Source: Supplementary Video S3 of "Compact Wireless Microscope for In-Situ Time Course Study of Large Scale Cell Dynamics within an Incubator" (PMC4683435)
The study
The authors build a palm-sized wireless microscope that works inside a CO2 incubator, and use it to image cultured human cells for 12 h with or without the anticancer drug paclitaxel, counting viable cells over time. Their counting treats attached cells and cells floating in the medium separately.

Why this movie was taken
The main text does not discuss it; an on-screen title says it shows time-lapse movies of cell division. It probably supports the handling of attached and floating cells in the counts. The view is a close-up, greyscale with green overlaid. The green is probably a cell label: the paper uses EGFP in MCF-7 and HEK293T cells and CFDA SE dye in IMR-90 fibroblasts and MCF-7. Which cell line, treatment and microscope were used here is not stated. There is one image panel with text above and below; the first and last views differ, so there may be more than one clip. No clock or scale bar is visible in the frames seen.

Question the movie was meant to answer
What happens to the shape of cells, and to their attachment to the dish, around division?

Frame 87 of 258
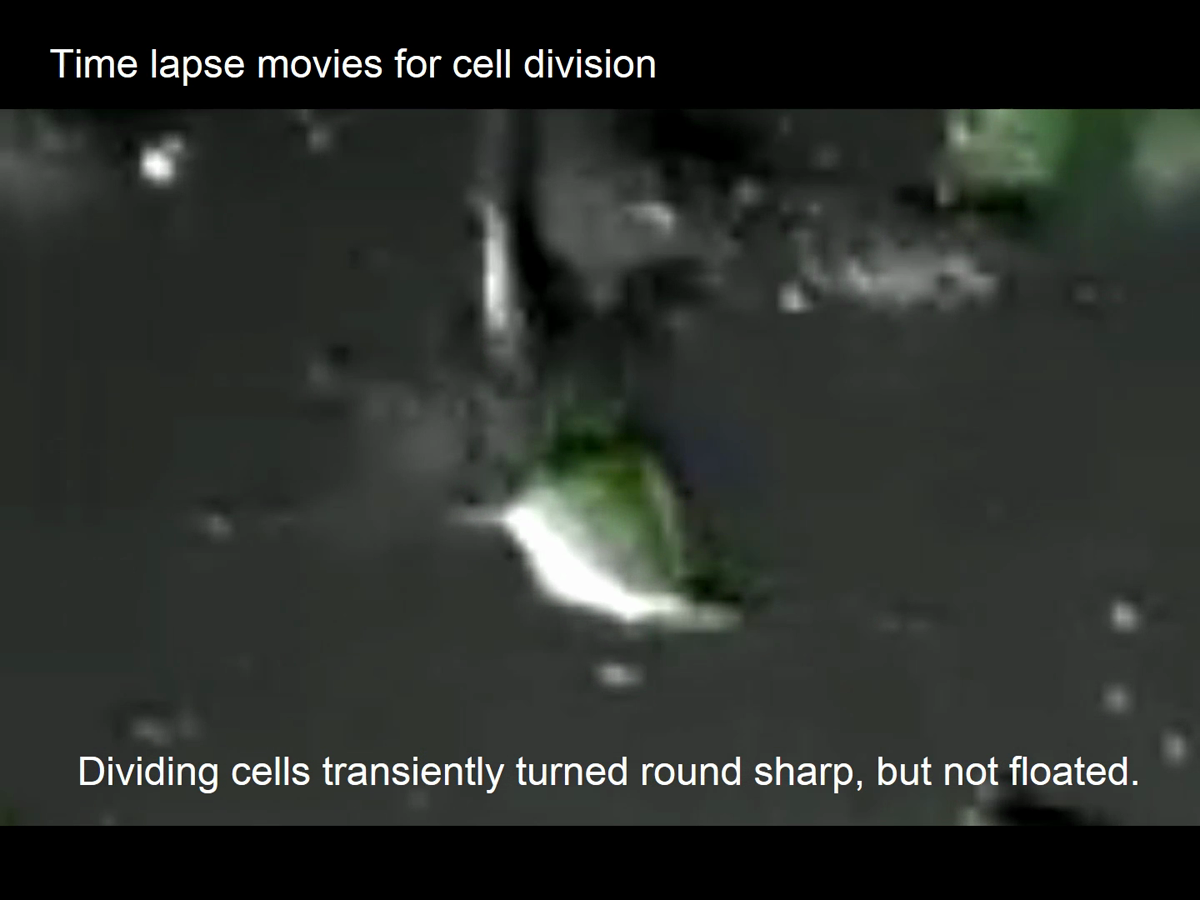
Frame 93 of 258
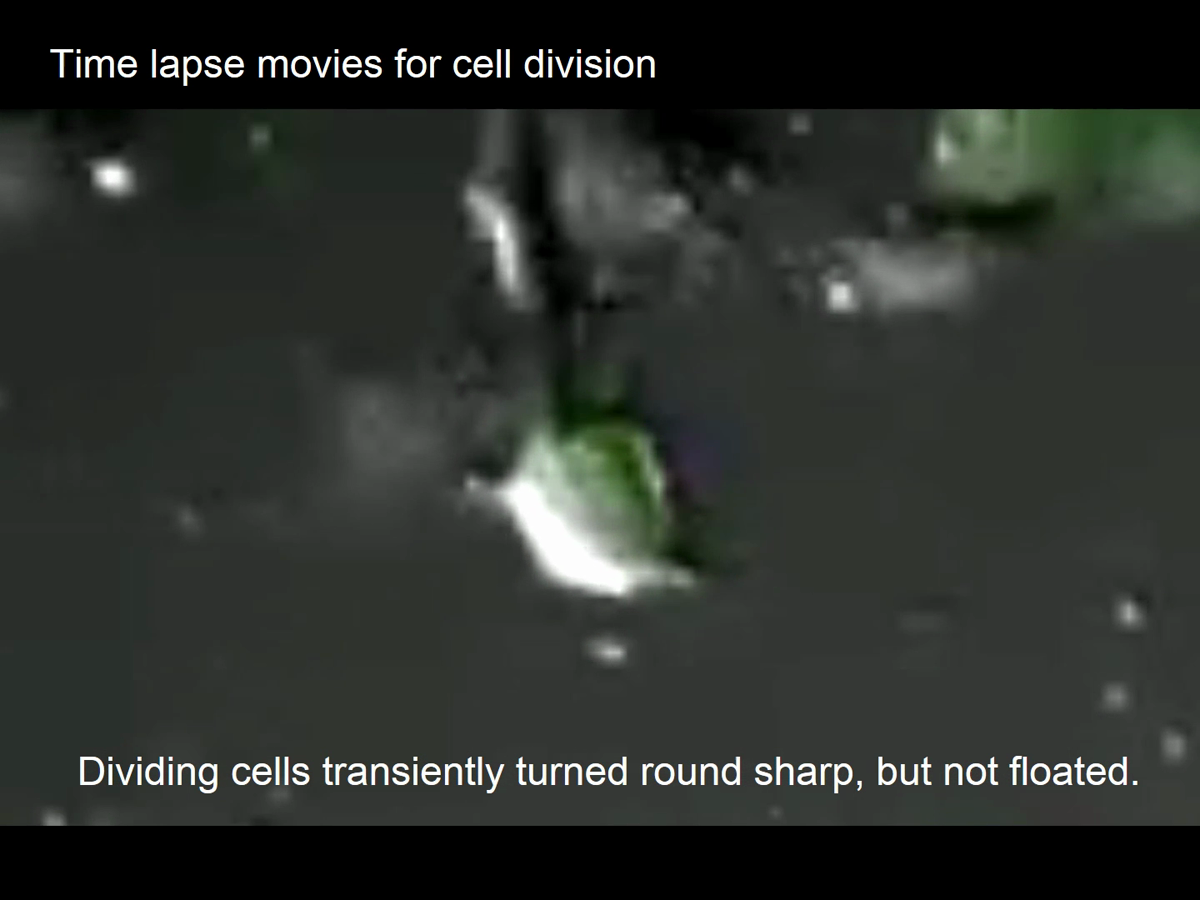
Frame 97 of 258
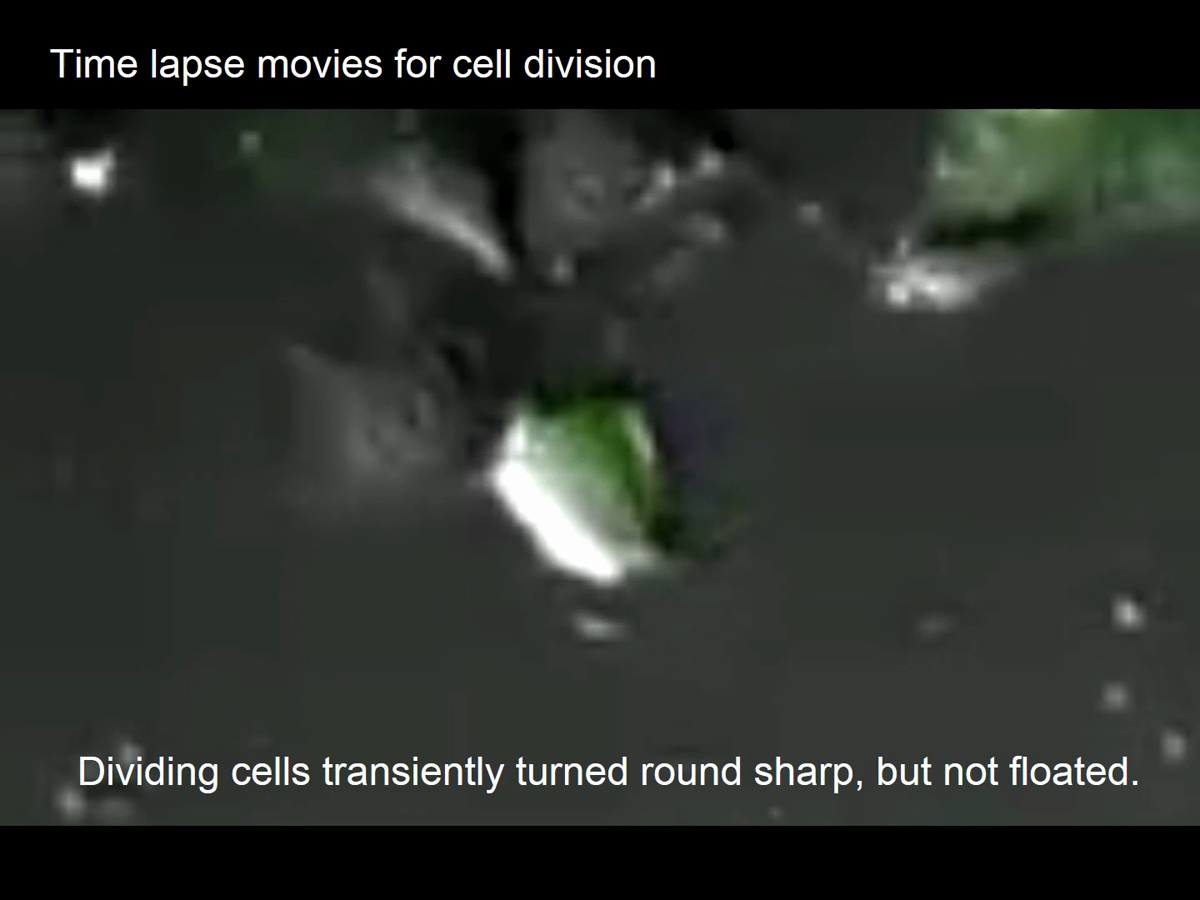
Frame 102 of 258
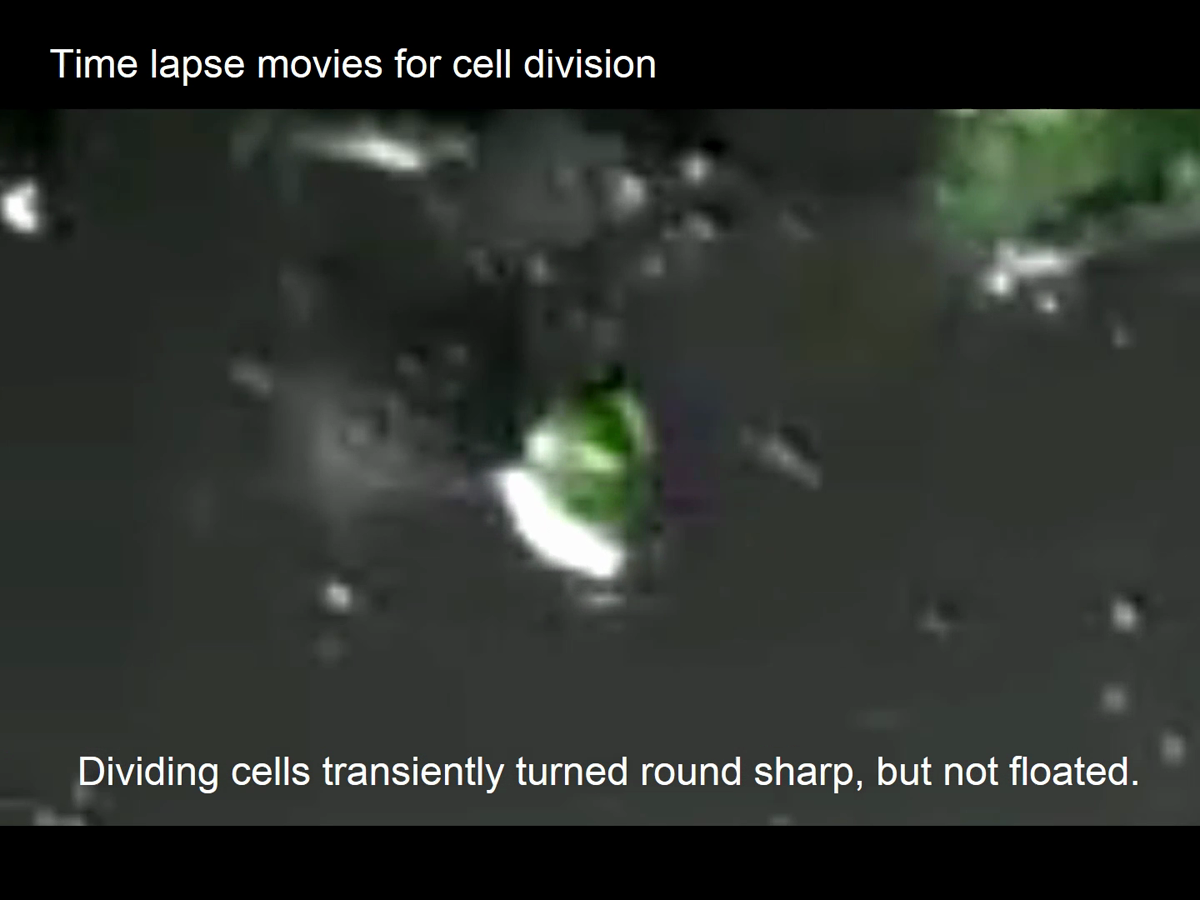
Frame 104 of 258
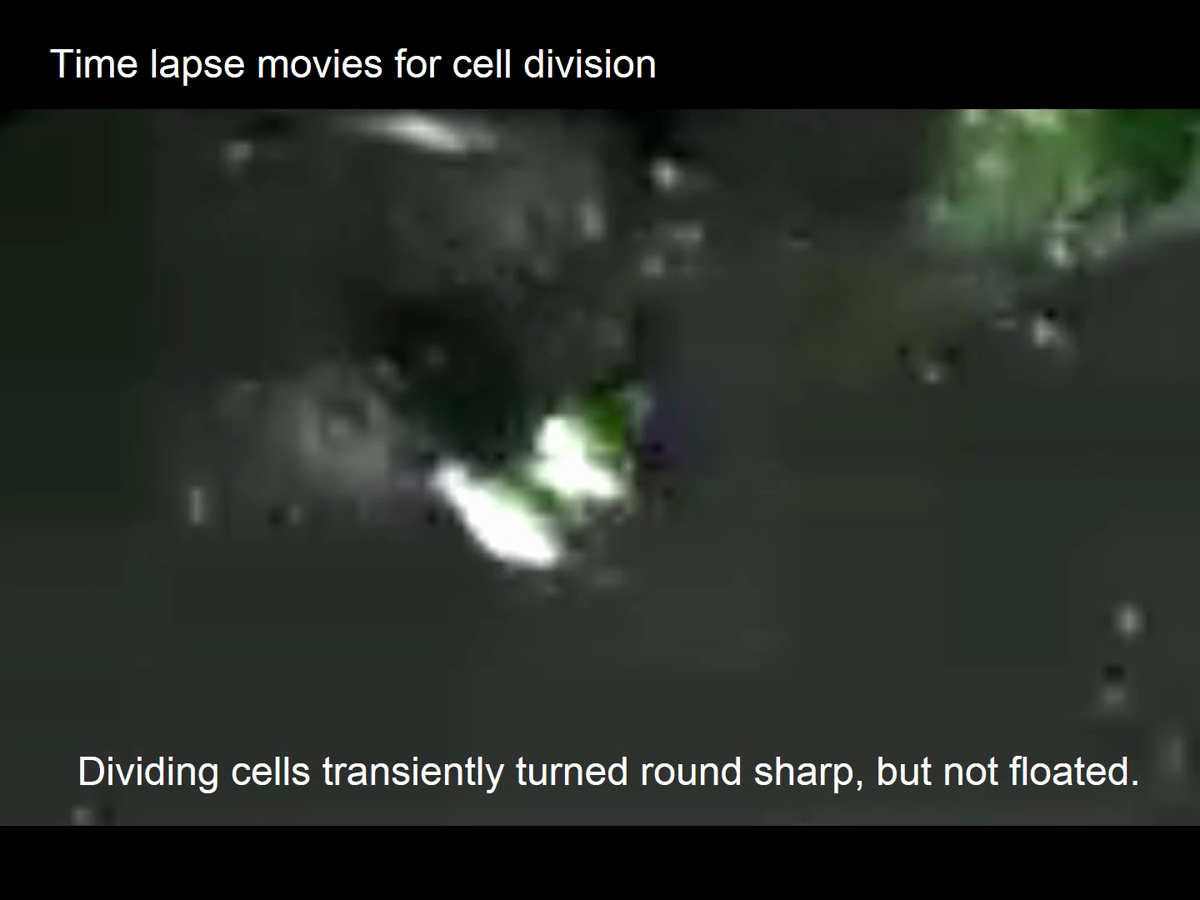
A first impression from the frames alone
The cell divides across, not along, the line of its last visible tethers. Seen: from frames 87 to 97 the rounded cell keeps a fine point beside the grey neighbour and a foot at the opposite end, and its lit edge runs between them. At frames 102–104 the cleft runs roughly parallel to that edge, and the two lit domes part at a large angle to it, close to perpendicular. The body tilted one way from the mother's axis and the daughters separated to the other side. This weakens the summary's idea that the earlier tilt itself turned the division axis. Established: in many adherent cells retraction fibres tend to align the spindle with the adhesive axis, and cells tend to divide along their long axis. Inference: unseen fibres, the pull of the neighbours or a near-isotropic cell may have set the axis, or the spindle or the cell may have rotated late. Oblique light makes edges in this orientation look strongest, and the body is nearly as wide as long by frame 100, so the angle is approximate.

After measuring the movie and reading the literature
Cell splits across its last visible anchor points
In the one cell seen dividing, the two halves parted at a large angle to the line between its last two visible anchor points, but the cause is untested, the side-lit optics can hide other anchors, and cells dividing off their expected axis are already known.

This rests on one cell: the only division found in the movie (1 of 1). The tests that would give a cause (spindle, DNA or membrane labels, turned illumination, more divisions) cannot be run here.

The labelled cell lies nearly horizontally, pulls in its ends, rounds up, and splits. As it rounds it keeps two visible anchors: a fine point on the left beside a grey neighbour and a foot at the lower right. Does it divide along the line joining them?

It does not. That line is steady, about 160 degrees at frame 87 and 155 at frame 101. When the furrow appears at frame 102 the two lobes of the green label lie along about 83 degrees, and in the next image, frame 104, along about 40. The cleft runs at 148 then 137 degrees. The daughters part about 57-83 degrees from the tether line, depending on the measure. The first reader's description is right, though "perpendicular" is strong.

Three results narrow it. First, the bright edge says nothing about adhesion: shading runs along roughly 45 degrees, and a simulated round dome shows an edge at 135 degrees. The simulation also shows that these optics favour seeing daughters that part along the shading direction. Second, the tether line is a chord: at frame 102 both ends belong to the lower-left daughter, and fibres on the dark side could be missed. Third, with tethers trimmed off, the body's long axis is about 104-122 degrees (frames 95-101, broad range), only 20-40 degrees from the first label axis. So the cell is seen to divide across its visible tethers, not shown to divide across its own shape.

The axis also moves. The label axis goes 83, 40, 31, 24, 17 degrees over successive images, with one image per step. A spindle nearer the tether line could have turned just before the furrow was seen.

The source paper shows the movie only to say that dividing cells round up yet stay attached; no figure or supplement page viewed shows this experiment. Off-axis division is unremarkable: shape predicted the axis to within 30 degrees in only 55.4% of HeLa cells (PMC4910015), and in the nearest paper a subset departs from the interphase axis and follows the last axis of rounding (PMC12193269). What is left as new is one cell that also departs from its visible tether line. By arithmetic, a random axis lies 65 degrees or more from a given line in 28% of cases.

Verdict: the geometry is real and the caution against crediting the tilt is fair; the cause is untested. This is a new case of a known kind, of low interest.

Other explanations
(a) Late rotation of the spindle or dividing pair, about 0.3. For: the label axis moves 83, 40, 31, 24, 17 deg over successive images, more than 40 deg in one step; the trimmed body axis goes 122, 77, 38 deg over f101, f102, f104. A spindle nearer the tether line could have turned just before the furrow was seen. Against: the daughters are already about 72 deg off at the first image with a furrow, and the tether line had not turned. Undecidable without a spindle label.
(b) True disregard of tether cues (weak adhesion sensing, label or treatment), about 0.1. For: body ratio about 1.2. Against: nothing specific; line and treatment are unstated.
(c) Optical artefact for the whole effect, about 0.05. For: the shading axis (about 45 deg) is nearly the daughter axis at f104; in simulation two domes separated at 105-165 deg did not resolve into two caps, so division along 155 deg would have been hard to see in greyscale. Against: two lobes in the green label on a similar axis, with saturated pixels masked, and two cells side by side later. Chroma compression means the label is not fully independent.
(d) Neighbour contact or pulling on the left, unranked: the left tip stays next to the grey cell; no force readout.

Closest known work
Nearest: PMC12193269 (passages read): most HeLa cells orient along the long interphase axis, a subset deviates, and the long prometaphase axis, set by uneven edge retraction, predicts better in HeLa and NIH/3T3. FAK-null cells that round completely (aspect under 1.2) fail to orient. Same: deviation from the interphase axis; a late axis that differs from it. Left as new: only that in one cell the daughters part at a large angle to its visible tether line as well.
PMC4910015 (passages read): in GFP-HeLa, shape-based prediction lands within 30 deg in 55.4% of cells, and edge-retraction velocity predicts better after rounding starts. Retraction speed was not tested here.
PMC7614879 (passages read): Ras-V12 severs retraction fibres and misorients division. Differs: induced oncogene.
PMC7521479 (passages read): spindle-cortex crosstalk can align spindles without fibre cues.
PMC6959978 (passages read): daughter pairs rotate after anaphase onset in mouse epidermis; similar to the later swing, different tissue and plane.

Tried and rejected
Lit-edge angle as an adhesion axis: rejected, a round dome gives 135 deg under the measured shading. Untrimmed body mask: unstable, 96-137 deg over f89-f101; redone with tethers trimmed over 12 threshold pairs, still broad. Lit-cap pairs in f106-f112: merged or changed with threshold. Maximum-variance gradient direction as a shading measure: weak and varying, 50-80 deg; bright-dark displacement was used, and two of nine frames disagreed. Search for a second division to compare: none found. Timing in minutes: no clock or interval given.

